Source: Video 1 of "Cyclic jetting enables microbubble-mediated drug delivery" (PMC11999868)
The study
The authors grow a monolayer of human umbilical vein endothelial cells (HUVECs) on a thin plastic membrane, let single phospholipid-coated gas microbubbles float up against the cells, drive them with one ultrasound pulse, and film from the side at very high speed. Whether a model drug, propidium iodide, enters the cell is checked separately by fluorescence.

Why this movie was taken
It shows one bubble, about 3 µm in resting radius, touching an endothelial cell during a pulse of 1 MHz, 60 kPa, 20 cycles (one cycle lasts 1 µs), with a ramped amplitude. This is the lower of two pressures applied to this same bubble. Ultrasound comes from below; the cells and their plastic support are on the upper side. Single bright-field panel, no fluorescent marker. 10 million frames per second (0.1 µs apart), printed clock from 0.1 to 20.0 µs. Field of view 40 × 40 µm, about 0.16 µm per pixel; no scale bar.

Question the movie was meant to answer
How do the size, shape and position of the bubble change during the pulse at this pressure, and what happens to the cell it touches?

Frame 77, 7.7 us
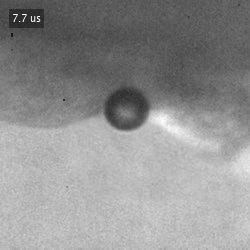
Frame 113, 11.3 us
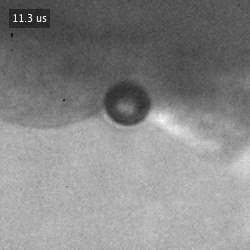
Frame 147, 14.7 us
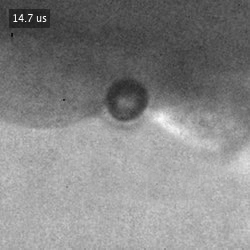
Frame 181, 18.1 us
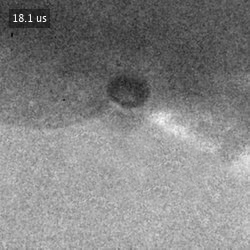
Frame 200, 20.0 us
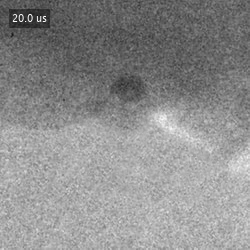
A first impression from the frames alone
The bubble creeps cellward without slowing, although its swelling has levelled off. Seen: at matched phase the centre stays within about 0.3 µm of its start until about 7.7 µs. It then moves about 0.5 µm per 3 cycles, later about 0.7 µm per 3 cycles, and totals about 3 µm (one resting radius) by 19.7 µs. Peak size has been near 8 µm since about 8.5 µs. Sideways motion is only about 0.2 µm, although the cell surface on one side of the contact slopes. Known: radiation force acts along the sound axis, and pulsation near a boundary also attracts a bubble. Inference: an elastic cell under constant drive should push back harder as it is indented. Steady drift therefore suggests that the cell yields viscously, recoils too slowly between cycles, or is not actually in the bubble's path. This could load the membrane cumulatively, so dose would depend on cycle number as well as pressure.

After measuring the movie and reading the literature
Pulsing bubble sinks steadily into a cell
In one filmed pulse a pulsing microbubble moved about 3 µm toward an endothelial cell at a steady rate, a motion the source paper already plots to 12 µs and explains with growing acoustic pull against a cell that resists mostly like a thick fluid.

An endothelial cell touched by a pulsing gas bubble is pressed on every cycle. The first reader saw this bubble move toward the cell without slowing and inferred viscous yielding. The tests that would settle the cause (bare plastic, free fluid, softened cells, frames after the pulse) are not available here.

The movement is real in this one bubble. Outlined in all 200 frames, at matched phase its centre rises 0.23 µm by 7.5 µs and 2.9 µm by 19.4 µs, at 0.23 µm per cycle before 14 µs and 0.24 after. Nearby cell edges stay still to about 0.1 µm. Cellward drift appears in 4 of 4 other cell movies tracked, all at higher pressure, but a steady rate appears clearly in none: two speed up, one of these then stops, and two are irregular.

The premise of constant drive is doubtful. Peak size levels off, yet minimum radius falls from 2.27 to about 1.8 µm and volume-rate power rises until about 17 µs, then drops. The published pressure is still rising at 12 µs.

The source paper covers most of this. Fig. 2c plots the same centroid to 12 µs. The authors model wave push plus attraction to the plastic, resisted by a spring-pot cell with exponent 0.8, close to a dashpot, and report full recovery. The viscous idea is theirs.

What remains is 12-20 µs. A simplified version of their balance, fitted before 12 µs, predicts the rest to about 0.1 µm with exponent 0.8, while a spring reaches half. A spring did worse than 0.8 in 7 of 7 main-movie settings with substrate pull. Against this, the exponent is not fixed: a near-dashpot wins with doubled pull, a thinner layer, or drive frozen at 8.5 µs; Video 2 prefers 0.5, with the spring marginally better than 0.8; and with no substrate pull the fit needs no cell resistance at all. Their published stiffness undershoots in my version. Rate-dependent yielding is therefore favoured, not shown, and sliding into the notch where the bubble starts is not excluded.

Nearest independent work shows bubbles reversibly pushing micrometres into soft gels with fast entry and slow creep. Dose accumulating with cycle number is untested; this pulse gave no uptake, and the authors assign uptake to jets.

Verdict: a sound observation on one bubble, already plotted and modelled to 12 µs; only its later, unremarked part is new.

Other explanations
1. Camera, stage or cell-layer drift: edges still to about 0.1 µm. Under 2%.
2. Constant drive with nearly pure viscous yield (the reader's idea): minimum radius and estimated force change after 8.5 µs and the pressure ramp still rises at 12 µs (Fig. 2b), so constant drive is unlikely. But a near-dashpot with frozen drive fits the late track to 0.16 µm, so the track alone does not exclude it. About 12%.
3. Mainly elastic cell with rising force: a linear spring falls short by half and is worse in 7 of 7 main-movie settings with substrate pull, but is not the worst model in Video 2. A softening spring is not excluded. About 8%.
4. Cell not in the path (bubble slides into the notch, or beside a cell in depth): the bubble starts at a notch apex, a side view cannot place it in depth, and primary force with fluid drag alone gives 0.22-0.28 µm/µs under an idealised phase and 60 kPa. With substrate pull removed, the model needs no cell, though it then misses the late track by 0.95 µm. Return to the start position favours recovery of something deformed. About 12%.
5. Centroid shift from lopsided collapse or jets: matched values at near-spherical maximum size drift equally. Under 3%.

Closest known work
Nearest is the source, PMC11999868 (opened): same bubble and pulse plotted to 12 µs, with a rate-dependent cell model. Left as new: only the 12-20 µs part of the track and its constant rate, n = 1.
PMC7605868 (opened): single bubbles, mostly 1-3 µm in radius, pushed by 1 MHz ultrasound into 2-8.7 kPa gels, fast entry followed by slow creep to a plateau over milliseconds and rebound over 1-2 ms; forces of order 10 nN, gel viscosity 0.1-0.2 Pa s. Same: reversible viscoelastic indentation. Differs: gel, 10 ms pulse, higher pressure, too slow to follow each cycle.
PMC10565720 (passages opened): strain in a cell beside oscillating bubbles at 5 million frames per second; no steady penetration in the passages read.
PMC10590420 (abstract only): bound bubbles displaced by ultrasound strain stem cells; much slower scale.

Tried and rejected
Threshold segmentation merged the bubble with the dark cell layer; replaced by closed-contour tracking. A registration call failed on an unsupported option; replaced by brute-force correlation. Speed correlates with oscillation strength at 0.90-0.92 in the main movie, mostly because of the ramp, and at only -0.05 to 0.77 in Videos 3, 15 and 16 (0.76-0.88 in Video 2 before 12 µs), so it is not used as proof. Video 14 was useless as a control. My earlier claim that exponent 0.8 is picked out by the late track was withdrawn after the sensitivity test: it depends on the assumed pull and layer thickness and does not hold in Video 2.

